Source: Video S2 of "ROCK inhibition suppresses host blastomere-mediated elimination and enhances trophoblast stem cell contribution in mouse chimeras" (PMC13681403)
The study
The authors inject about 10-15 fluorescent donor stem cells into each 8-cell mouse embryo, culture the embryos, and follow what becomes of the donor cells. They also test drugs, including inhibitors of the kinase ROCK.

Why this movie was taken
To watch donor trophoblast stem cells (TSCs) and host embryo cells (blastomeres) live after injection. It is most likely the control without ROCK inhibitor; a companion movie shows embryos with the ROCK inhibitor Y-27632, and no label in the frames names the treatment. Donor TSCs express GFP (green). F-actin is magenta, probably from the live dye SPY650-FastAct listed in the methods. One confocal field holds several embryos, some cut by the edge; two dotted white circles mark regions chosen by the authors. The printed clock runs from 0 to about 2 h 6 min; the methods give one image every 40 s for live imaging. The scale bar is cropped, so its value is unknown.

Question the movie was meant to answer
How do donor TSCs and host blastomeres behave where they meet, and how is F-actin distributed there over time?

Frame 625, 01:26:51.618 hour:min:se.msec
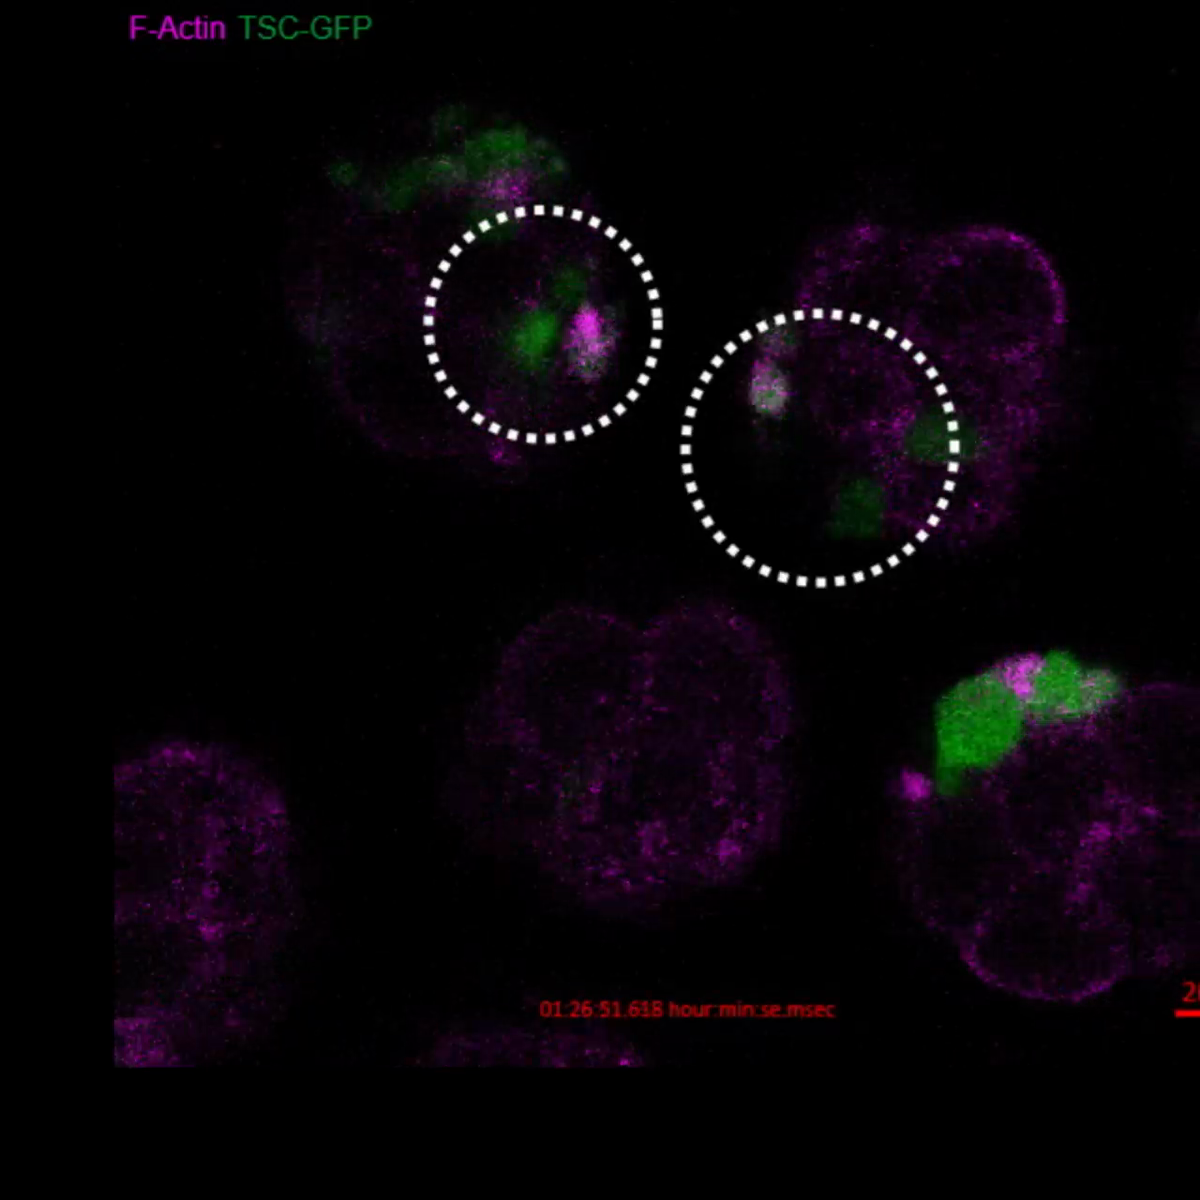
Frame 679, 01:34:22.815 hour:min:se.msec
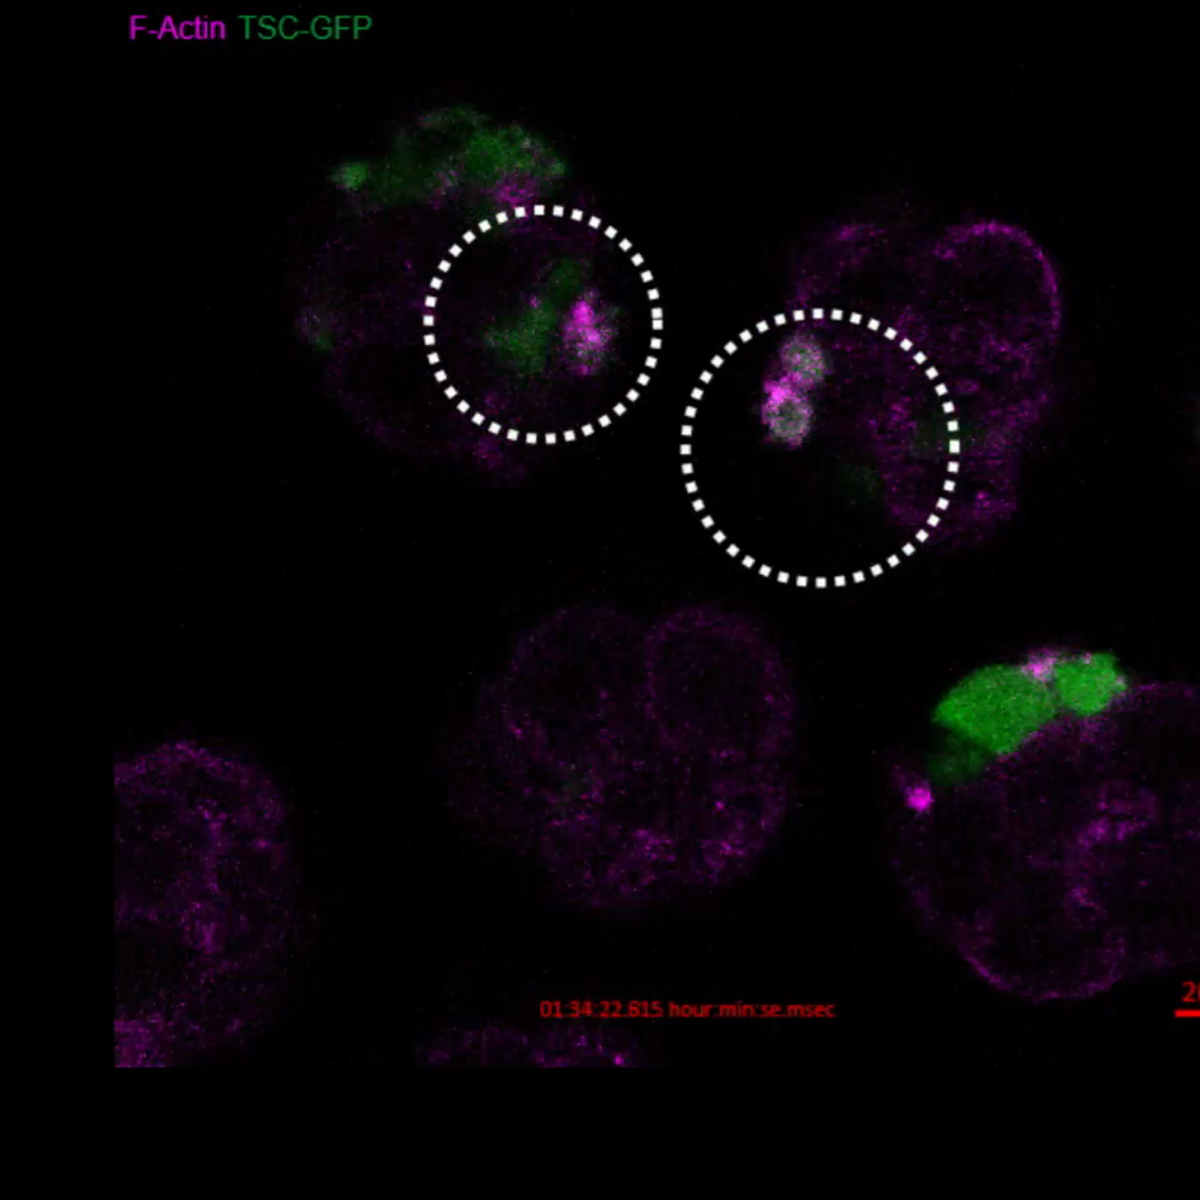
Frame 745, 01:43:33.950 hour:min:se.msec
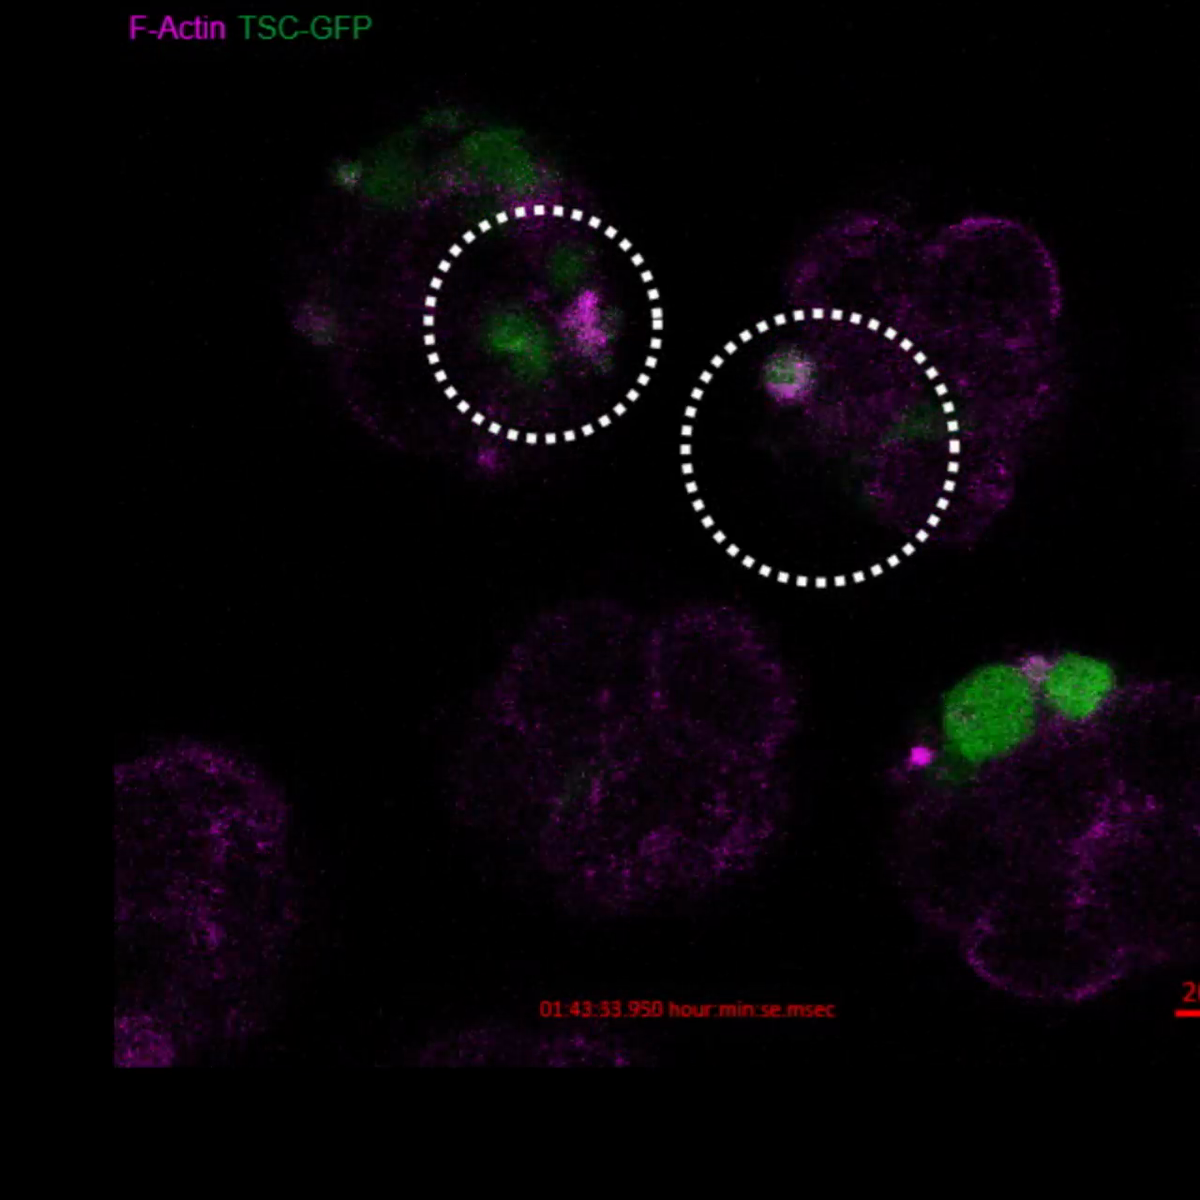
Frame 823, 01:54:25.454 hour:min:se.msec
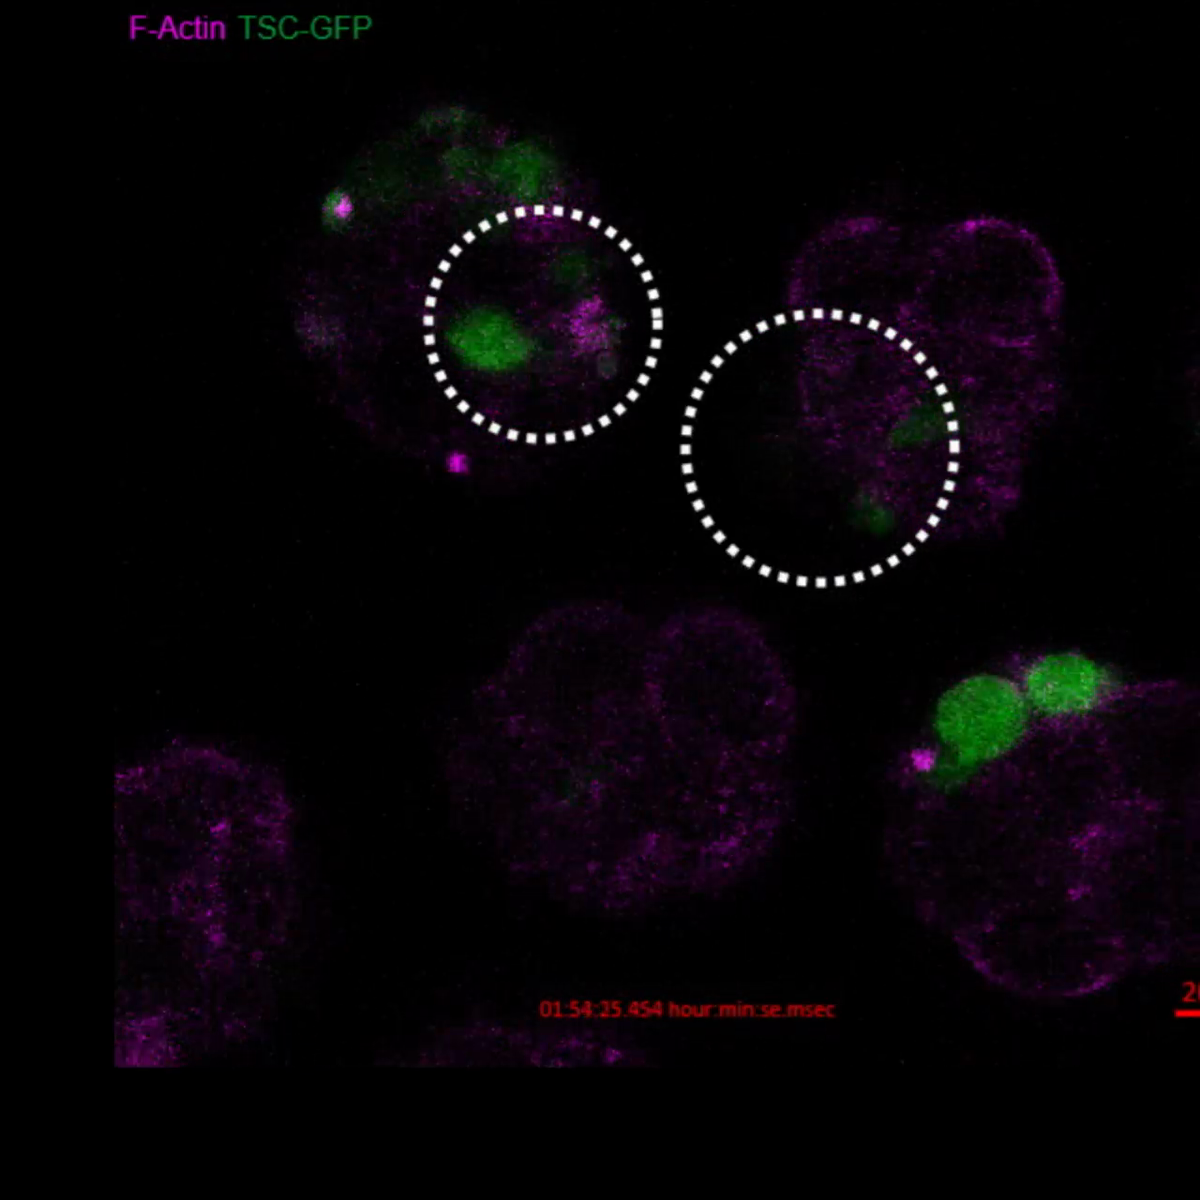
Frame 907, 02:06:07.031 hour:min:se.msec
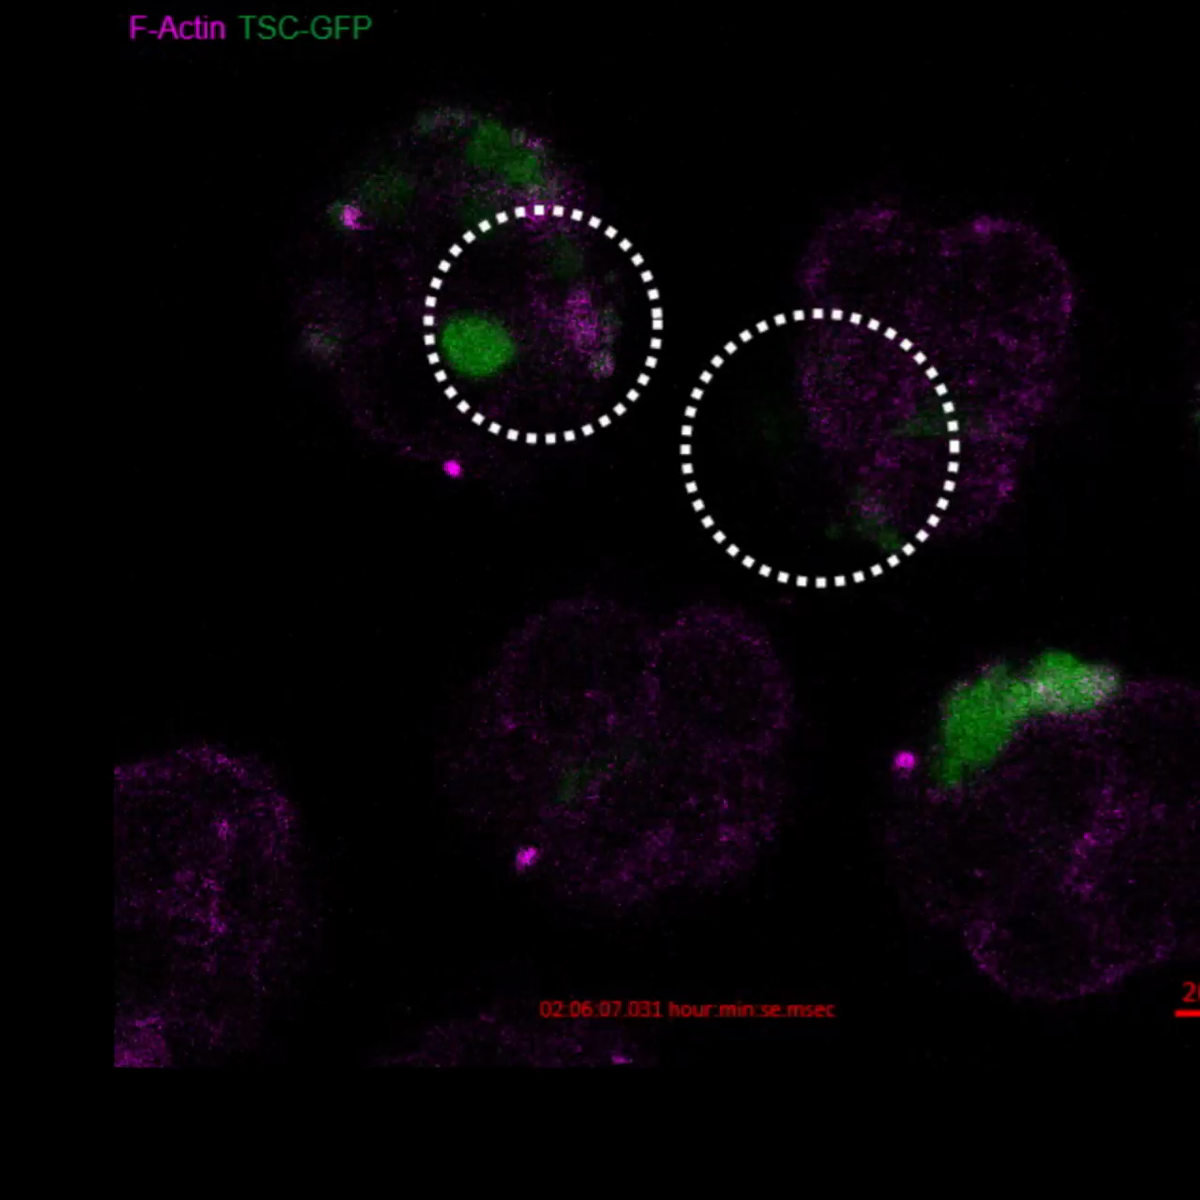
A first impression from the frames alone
A donor TSC advances inward as a tongue, trails a tail and rounds up deep within the host outline without a visible actin cup. Frames: from about 1:36 the TSC narrows toward the embryo's interior. By 1:47-1:54 it is a larger body with a tail pointing back, and by 2:06 it is a smooth bright oval with host signal on every side. It does not return. Inference: this order fits entry into a blastomere or a tight cleft, by donor invasion or host engulfment. It contrasts with the surface TSCs, whose shape changes keep reversing. Rotation of the embryo or drift through one optical plane could also enlarge and displace the profile.

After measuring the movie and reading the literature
Donor cell seems to slip inward, round up
Near the end of the movie one donor stem cell profile pushes out a tongue, pulls in its tail and rounds up further inside the embryo's outline, but the embryo turned or shifted in focus during the same minutes, so one optical slice cannot tell entry into a host cell from sliding between host cells or simply coming into view.

What decides this finding is missing: depth. The movie is one optical plane without a host membrane marker, and the embryo did not hold still in that plane. Entry into a host cell is shown in 0 of 1 events.

What is seen is one donor profile in one embryo. For 94 minutes it stays beside a bright F-actin focus. Between 94 and 97 minutes it puts out a narrow tip toward the interior. The front moves first, the rear lags and then retracts, and from about 116 minutes the profile is a smooth oval that stays to the end. Two host patches in the same embryo move only 6-13 px, and the other way in x, so sideways drift is not the cause.

Against a simple inward move, the whole embryo changes appearance at 103-111 minutes, during the main displacement. All four other landmarks measured change: the F-actin focus and a dim green neighbour fade, a blob appears on the left, and a spot on the lower rim slides left as the cell does. The top donor cluster rearranges, two other embryos show peaks near the same time and the centre one does not. Green in the profile rises almost six-fold. Two brightness peaks at 96-101 minutes could be two cells. In favour of a real move, the tongue begins 6-8 minutes before the embryo-wide peak, and a lagging, retracting tail is not what a rigid turn easily gives.

There is no leading-edge actin cup at 105-111 minutes, but a faint late rim appears on the trailing and upper side. The dye has lost about a third of its signal, and the cup test lacked an exact positive control, so it says little about host engulfment.

Video S1 shows one donor lobe crossing a host border, capped by F-actin, and rounding up inside; the paper prints it as Fig S2A and calls the process invagination. In Video S3, with ROCK inhibitor, a donor wedge lies between blastomeres and round profiles also lie deep in the outline, so a deep oval does not prove entry. Video S3 appears to run in reverse time.

I put inward movement into a blastomere or cleft at about 0.5 and a plane change or second cell at about 0.5. If it is entry, the source paper already reports that kind of event. Donor-driven, entosis-like entry is compatible with the drop in TSC protrusions and migration under ROCK inhibitors, but untested. Z-stacks with a host membrane marker, and ROCK inhibition in one partner only, would decide.

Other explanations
(1) Embryo roll or z-shift brings more of an already deep cell, or a second brighter cell, into the plane; about 0.5, as likely as the leading reading. FOR: embryo-wide change at 103-111 min, right-hand neighbours fading while a left-hand blob appears, lower-rim spot moving left, six-fold rise in green, two brightness peaks. AGAINST: tongue precedes the peak; lower-left rim still correlates at 0.94-0.95; rigid roll does not easily make a tail that lags and then retracts. (2) In-plane drift of the whole embryo: excluded by two patches. (3) Cleft migration versus internalization: not separable; Video S3 has wedges in clefts and deep round profiles. (4) Host phagocytosis with an actin cup: not seen at the leading edge, but bleaching and low magnification make the test weak; Video S1's cap reaches 138 against 87 in host cytoplasm. (5) Donor-driven entosis-like entry: untested.

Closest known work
Nearest and opened: PMC13681403 (source). Same donor cell, host stage, lobe-then-round order within a host cell (Fig 2G, Fig S2A, Video S1); differs in showing a host F-actin outline, which is absent here at the leading edge. What is left as new is only this one undescribed example, with a lagging tail and unproven entry. PMC8085119 (opened by keyword): mouse blastocyst cells engulf neighbouring apoptotic cells, RAC1 around phagosome-like structures; dying prey, not live donors. PMC7026421 (opened by keyword): short article on entosis in tumours, inner cell invades through Rho-ROCK actomyosin contraction; same idea, different cells. PMC12524069 and PMC5101832 (search text only): ROCK-driven contraction of the inner cell in entosis; mouse ESCs entering mesenchymal stem cells by entosis.

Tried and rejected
Phase-correlation registration was locked by the static drawn circle and gave false zero shifts; replaced by template matching. The whole-contour F-actin ring average failed its positive control, blurring Video S1's cap; replaced by angular sectors in the main movie and a local maximum in Video S1, which are not the same measurement, so the cup test has no exact positive control. First tracking run failed for memory. The tracker also clips at x 550 before 110 min and may include a little of the neighbour. The claim that surface TSCs keep reversing was not measured, and no cell was tracked in Video S3. Searches found no other direct match for engulfment of live donor cells by blastomeres.

